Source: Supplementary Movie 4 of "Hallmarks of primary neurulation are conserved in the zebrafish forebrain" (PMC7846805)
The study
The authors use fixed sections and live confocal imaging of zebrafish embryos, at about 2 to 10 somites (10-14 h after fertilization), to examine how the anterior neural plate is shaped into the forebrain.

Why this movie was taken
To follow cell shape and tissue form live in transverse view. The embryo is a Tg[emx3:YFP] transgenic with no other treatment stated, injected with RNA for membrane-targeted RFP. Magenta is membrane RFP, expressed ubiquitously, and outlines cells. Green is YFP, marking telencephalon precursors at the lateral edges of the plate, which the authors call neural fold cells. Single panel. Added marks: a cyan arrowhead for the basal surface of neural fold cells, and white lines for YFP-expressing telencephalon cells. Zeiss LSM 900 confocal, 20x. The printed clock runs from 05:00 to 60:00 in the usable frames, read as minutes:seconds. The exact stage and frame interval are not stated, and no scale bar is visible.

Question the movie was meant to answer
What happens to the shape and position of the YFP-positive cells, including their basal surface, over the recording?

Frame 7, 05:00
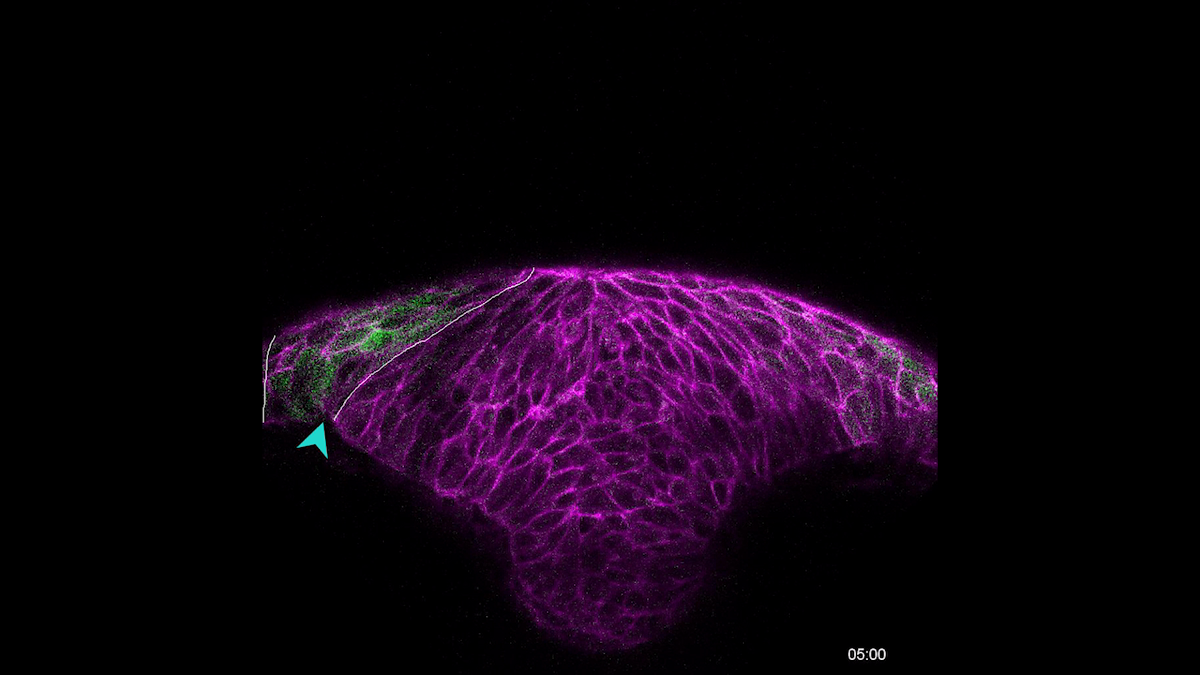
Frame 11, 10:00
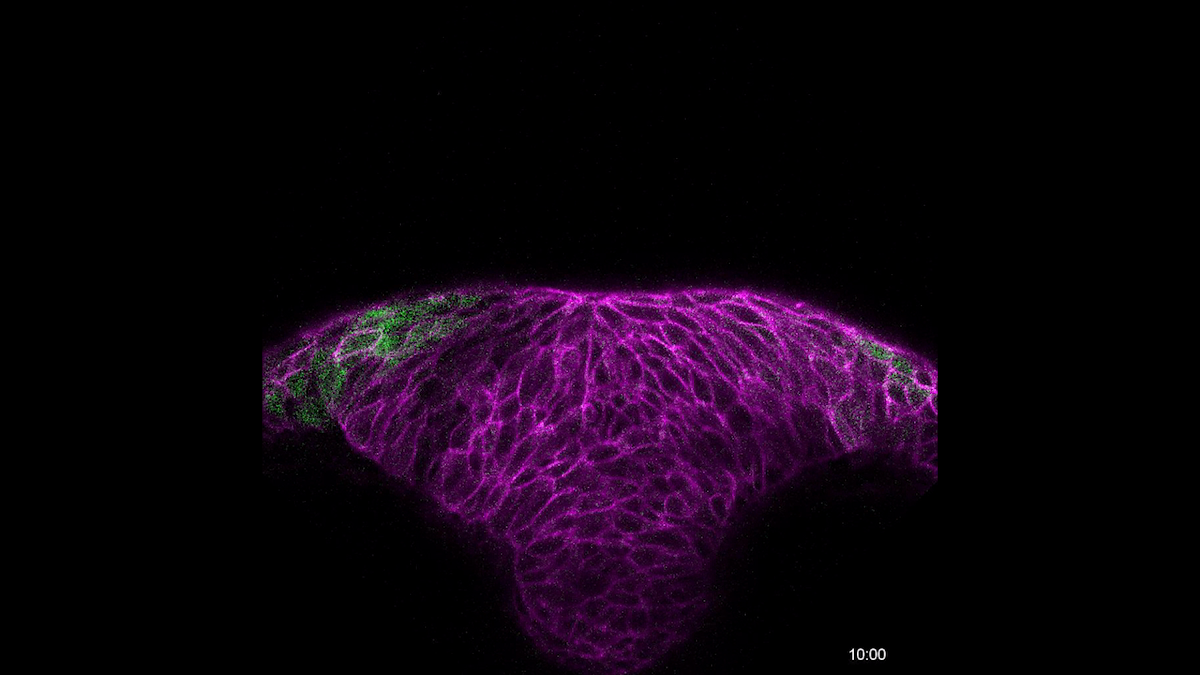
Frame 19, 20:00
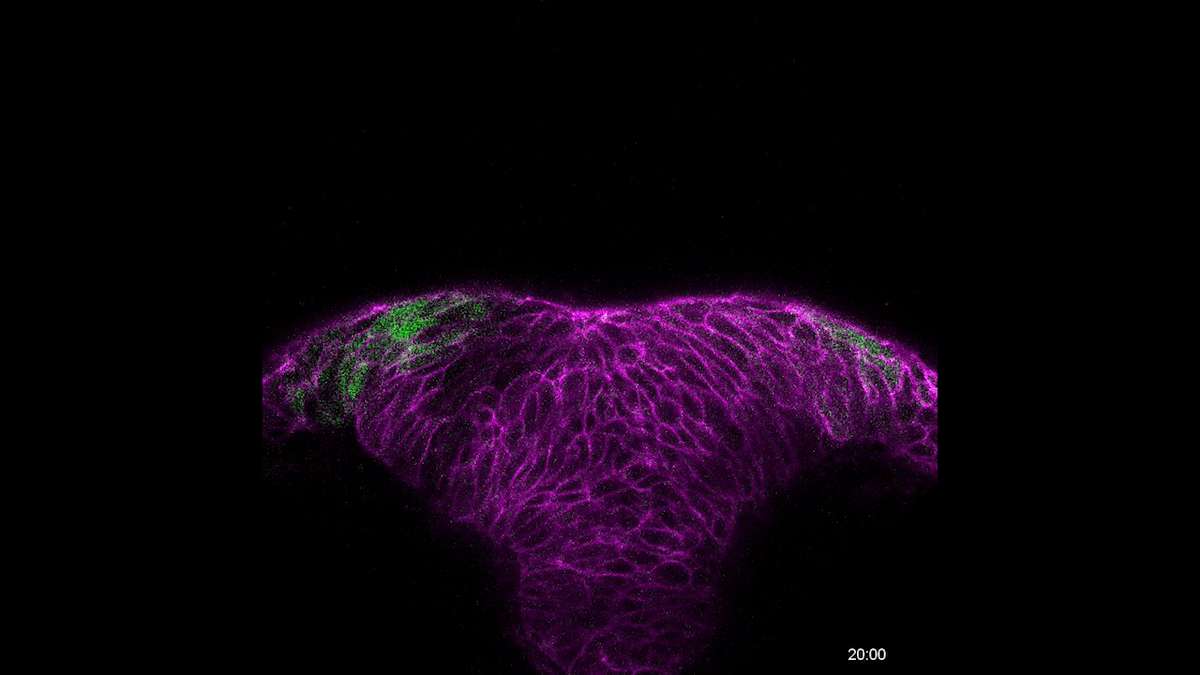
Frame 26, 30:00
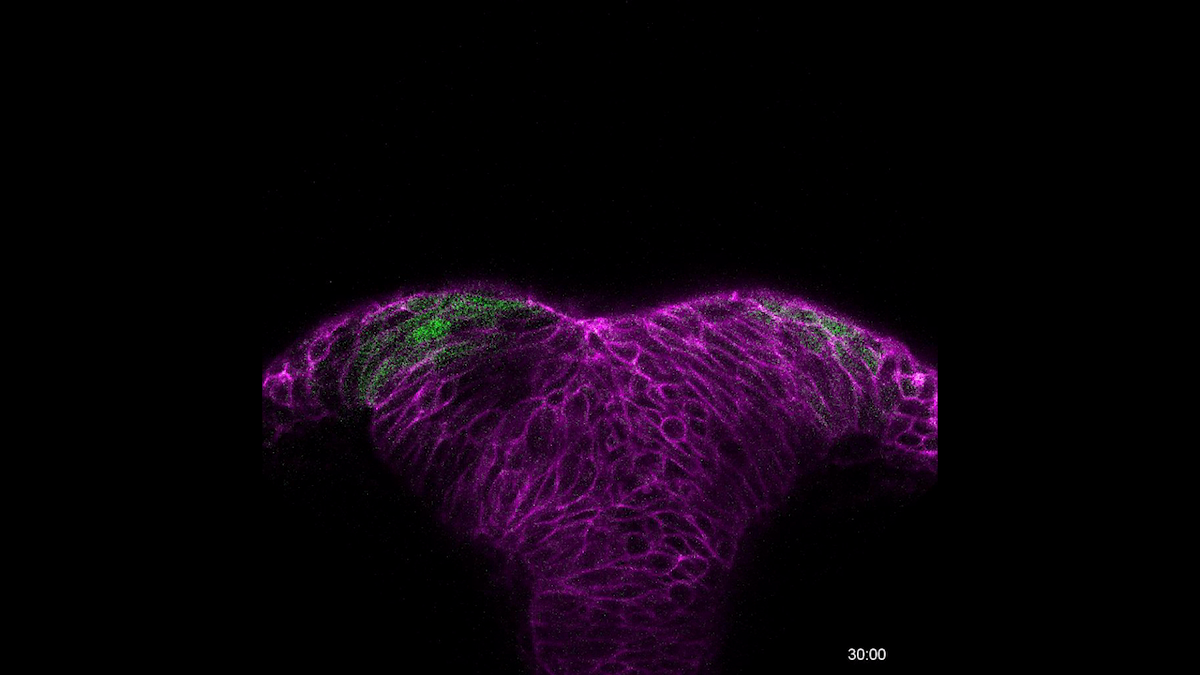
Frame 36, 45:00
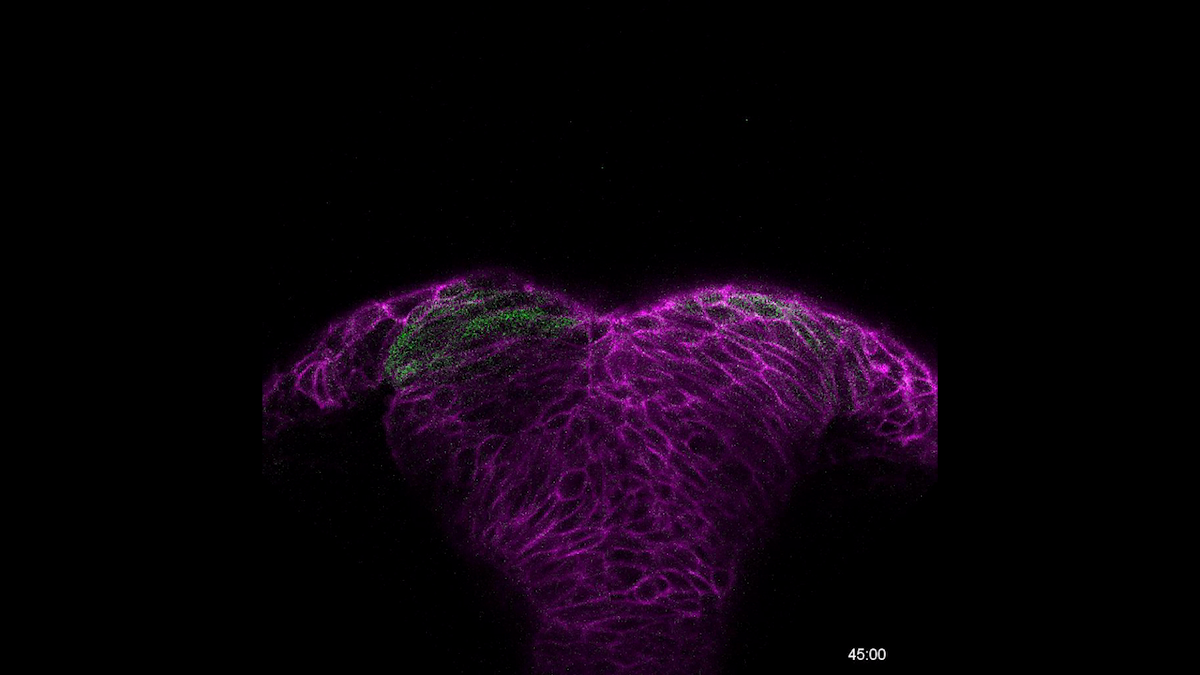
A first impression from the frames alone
YFP-positive tips overtake a nearly stationary surface landmark, and the surface segment beyond it is then gone. Seen: from about 15:00 a thin, straight, bright membrane segment runs from the groove floor up the wall, with a bright point at its lateral end by 20:00. From 20:00 to 30:00 that point hardly moves and the segment does not shorten. Over the same interval the leading YFP-positive ends advance until they meet the point. By 40:00 the segment is no longer recognisable and labelled cells reach the groove. Inference: the labelled cells first extend beneath a stable surface, then the unlabelled surface between them and the midline is lost quickly, by apical shrinkage, internalisation or displacement of a covering cell. This would separate an advance from within from simple carriage by a narrowing surface. The straightness could mean tension, or only a flattened covering cell.

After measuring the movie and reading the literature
Future forebrain cells slide beneath a near-stationary skin
In one zebrafish embryo, on both sides of the folding forebrain, future telencephalon cells move toward the midline underneath surface marks that barely move, most likely because an outer covering layer stays in place above them.

In zebrafish the neural plate is not a free surface: a thin squamous epithelium, the enveloping layer (EVL), covers it. The question was whether a bright point and line on the left groove wall show a neural surface that first stands still and is then suddenly lost as YFP-positive telencephalon precursors arrive.

The limits come first. There is no EVL marker, one optical plane and 5-min sampling, and the 35:00 image is missing exactly where the segment is said to vanish. Continuity of the left mark across that gap rests on its position; the surface profile match is not above chance.

The first half holds. The point stays within 4 px from 10 to 30 min, while the YFP front moves from x=480 to 541 and passes below it. The line does not shorten: 47 to 55 px.

The second half does not hold as written. A point is still at x=534, 530 and 526 at 40, 45 and 50 min, with labelled cells well past it. The line fades from about 150 to 75 grey levels and blurs, while the right reference surface does not dim. The distance from point to groove does not shrink. Brightness is lost; nothing shows a segment being consumed.

The other side behaves alike. A mark drifts only from x=741 to 720 while YFP tips travel from 859 to 665, crossing at about 30-45 min depending on threshold. So passage is seen on 2 of 2 sides of 1 embryo: marks approach by 8%, tips by 80%. Without seeding, early surface shifts are mostly small and well-matched deep shifts are medial. In Movie 3 the photoconverted surface band narrows by 21% over the movie while deep tissue narrows by 78% by frame 17 and then partly re-widens; with a fixed threshold the surface band instead dims away.

The best reading, at about 80%, is that fold cells slide under a nearly stationary EVL. The line was probably bright because EVL and strongly labelled medial neural surface were stacked. EVL identity comes from position (Fig. 6a1, b1) and the cause of fading is inferred. The first reader's flattened covering cell is favoured over loss of surface. Because the fixed layer is not the neural surface, it cannot say whether fold cells advance actively or are pulled.

The source paper suggests the EVL as a stable substrate and says it could not directly assess its role. A 2025 study reports hindbrain plate cells gliding past a stationary EVL. What remains is a forebrain case in one embryo, which needs a 3D recording with an EVL marker.

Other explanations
1. Unlabelled NEURAL surface segment lost quickly by shrinkage or internalisation, with no sliding cover: about 8%. For: medial cells constrict and sink here (source Figs 5-7), and may well supply the bright material that leaves from under the cover. Against: no shortening at 15-30 min; point-to-groove distance 56-76 px at 40-50 min; point found at the same x after the gap.
2. Covering cell moved or left the optical plane, and a different bright point took its place: about 8%. For: 10-min gap, blurring, no significant profile match across it. Against: same x after the gap; the right mark holds through the same gap (733 and 733; surface shift 0, r 0.40, only just above null). Partial tilt probably adds to the fading anyway.
3. Bleaching, display or drift: about 2%. The right reference surface does not dim; mark-to-mark against tip-to-tip removes drift.
4. YFP switching on in more medial cells instead of movement: about 2%. Against: labelled bodies keep coherent elongated shapes and matched deep red membranes also shift medially.
Tension in the straight segment: cannot tell; no recoil or myosin data.

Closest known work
NEAREST: PMC12509490 (opened; Dev Dyn 2025). Zebrafish hindbrain plate cells 'glide' past 'stationary EVL cells', in near-continuous contact. Same: motile neural plate under a static EVL at a similar age. Differs: hindbrain, and no tracking of labelled forebrain fold cells. What is left as new: a two-sided measurement, in one embryo, of emx3-labelled forebrain fold cells passing surface marks in transverse view.
PMC7846805 (source, opened): EVL as possible stable substrate; not measured.
PMC3898423 (passages opened): emx3:yfp telencephalon reorganisation during eye-field morphogenesis; the passages returned do not describe the EVL.
PMC10659374 (passages opened): zebrafish fold-and-fuse neurulation; the passages returned do not treat the EVL.
PMC3520737 (searched): no match for EVL or emx3.
PMC6372647 (abstract only): medial plate cells constrict their dorsal surface during internalisation.

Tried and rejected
The first green-threshold tip detector saturated at the window edge in every frame and was replaced by density of green-dominant pixels. Automatic groove-floor detection jumped between bright points, so the segment's lower end is hand placed. The outline-bump detector on the right was unreliable from 30 min. Unseeded profile matching is supporting only: it fails after 50 min and is not above null on the left at 25-40 min. Movie 3 with a fixed threshold suggested that the surface band shrinks and vanishes; the self-scaled half-maximum keeps it, and both are reported. The clock crop in a check was blank; times rest on the supplied clock table. No pixel size was available, so no speeds in microns. Movie 5 could not test it.

